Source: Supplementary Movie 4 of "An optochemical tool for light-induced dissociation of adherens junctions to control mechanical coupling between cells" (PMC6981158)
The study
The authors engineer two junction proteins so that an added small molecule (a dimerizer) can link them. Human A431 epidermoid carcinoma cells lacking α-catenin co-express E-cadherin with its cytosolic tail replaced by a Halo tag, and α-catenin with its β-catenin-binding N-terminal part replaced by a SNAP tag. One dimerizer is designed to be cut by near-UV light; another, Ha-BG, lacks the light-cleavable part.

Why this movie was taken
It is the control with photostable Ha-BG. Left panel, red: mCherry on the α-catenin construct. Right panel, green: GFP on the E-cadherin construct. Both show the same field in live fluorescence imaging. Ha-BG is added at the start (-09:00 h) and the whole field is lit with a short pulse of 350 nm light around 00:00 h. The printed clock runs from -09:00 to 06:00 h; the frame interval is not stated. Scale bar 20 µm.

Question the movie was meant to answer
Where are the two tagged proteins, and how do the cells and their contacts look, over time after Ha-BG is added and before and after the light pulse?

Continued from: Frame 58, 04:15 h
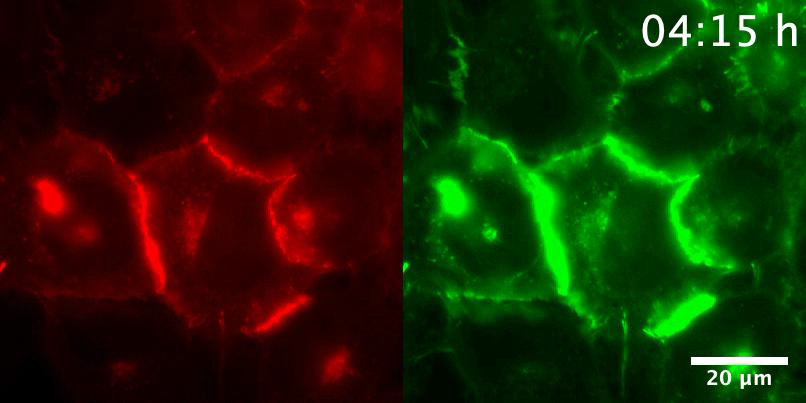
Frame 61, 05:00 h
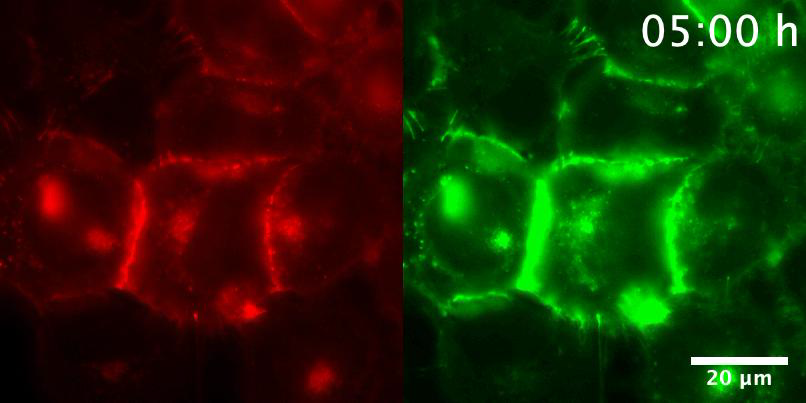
The right central cell's neighbours are rearranging while its coupled junctions hold. The beaded border between the upper and earlier rounded cells slid about 10 µm toward the central contact, so the thin border I described last time shrank to a stub. Meanwhile the upper cell's contact lengthened from about 20 to nearly 30 µm, losing its kink by 04:45 and running almost straight by 05:00. Continued spreading of the upper cell probably pushed this vertex along, with actomyosin shortening the displaced border. It resembles the early phase of neighbour exchange in other epithelia, though no exchange is complete.

The central contact swung to the opposite tilt and shortened slightly, and the right-hand arc straightened, consistent with rebalanced tension. The torn lower-right bar collapsed further into a round clump about 10 µm across, with α-catenin strongest at its outer edge, supporting recoil after lost anchorage, although a sloping contact could look similar. Both proteins still share the moving borders, so this is remodelling through an intact bridge.

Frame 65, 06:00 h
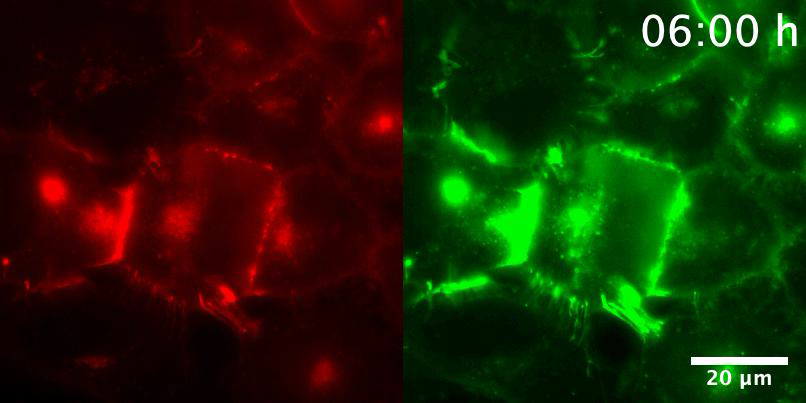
The coupled junctions end the movie still contracting, spreading and tearing in places, with no general loss of adhesion. The central contact shortened from about 23 to 17 µm while its cadherin widened into a wedge on the left central cell's side. α-Catenin stays sharpest along the opposite edge, with a hazier patch in the wedge, so the wedge probably combines compressed or overlapping junction with an internal pool that came to lie beside it by 05:15.

The border above the right central cell regrew from its stub to about 15 µm by 05:30, so the neighbour exchange I suggested did not proceed. By 06:00 it had broken into a cluster with fine threads, while the remaining upper contact straightened and joined the right-hand contact at a sharp corner. The lower-right clump drew out into parallel fibres carrying both proteins, suggesting renewed pulling.

Six hours after illumination, shared α-catenin and cadherin still support a photostable bridge, though cleavage was not measured directly.

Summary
Ha-BG probably rebuilds the missing link between E-cadherin and α-catenin, letting cadherin adhesions grip actin. At –09:00 h the α-catenin construct was diffuse in the cytoplasm, while the E-cadherin construct formed ragged edge patches and an internal pool. α-Catenin appeared on that pool and on a few cadherin streaks by –08:15. The gap between the central cells closed by –07:30, and α-catenin traced nearly the whole contact by –06:00. Its cytoplasmic signal dimmed, fitting recruitment, although bleaching and cell flattening could contribute.

From –05:00 to –00:30 more borders gained both proteins, while contacts stayed serrated and corners opened and closed, probably under actomyosin pull. By the "before" frame the network looked polygonal, partly perhaps through a focus change. After the pulse the proteins stayed together to 06:00 h. Borders kept sealing, tearing and shifting. One cell rounded before the pulse and respread around it; another rounded from about 00:30, very probably divided between 01:15 and 02:00, and its daughters formed a new border by 02:30. This fits division and local remodelling through an intact bridge.

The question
The movie answers the localisation question clearly for this field. At –09:00 h α-catenin is cytoplasmic and cadherin patchy; by –05:00 both share serrated contacts, and in the "before" frame they mark a polygonal network. Across the pulse, α-catenin at cadherin-rich sites stays about 1.8–1.9 times as bright as beside them, and it is still about 1.7 times at 06:00. In the companion movie with the photocleavable dimerizer (Supplementary Movie 3), the same ratio falls from about 1.5 to 1.0 in the first image after the pulse. The pulse therefore did not visibly dissolve these junctions, and the loss in the companion movie is best explained by cutting the linker.

The mechanism is answered only partly. Co-localisation does not measure covalent linkage or adhesion strength, there is no untreated field here, and focus shifts and an unstated interval around the pulse limit comparison of contact shape.

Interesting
First, α-catenin joins the internal cadherin pool by –08:15 and remains in compact bodies at 06:00. Ha-BG may couple the proteins before cadherin reaches the surface, or coupled complexes may be internalised; in A431 cells, forced junction loss sends E-cadherin and β-catenin to a perinuclear recycling compartment (PMC2640460). In Supplementary Movie 3 a compact body kept its α-catenin signal after the cut while contacts lost theirs, so the signal in such bodies need not report an intact bridge; red tags can also persist in lysosomes (PMC10085801). I am confident of the overlap, but not its origin. Golgi, endosome and lysosome markers, with surface-cadherin pulse labelling, would distinguish these.

Second, the dividing upper cell kept a plaque of both proteins through rounding (01:15), which unfolded into a smooth arc as a daughter respread (02:00). Engineered junctions probably survive division and can form anew between daughters. The waist and new border are visible, but chromosomes are not labelled. A chromosome marker and z-stacks would test this.

Third, the central contact remains serrated for hours and corners repeatedly reopen. In endothelial cells, discontinuous junctions sit at the ends of stress fibres (PMC2845098), and something similar may hold here. The construct lacks α-catenin's N-terminal part, and the bridge bypasses β-catenin, so normal regulation may also be missing; ordinary A431 junctions might behave similarly. The pattern is clear, its cause speculative. Actin imaging, myosin inhibition, laser ablation and comparison with full-length α-catenin rescue would help.

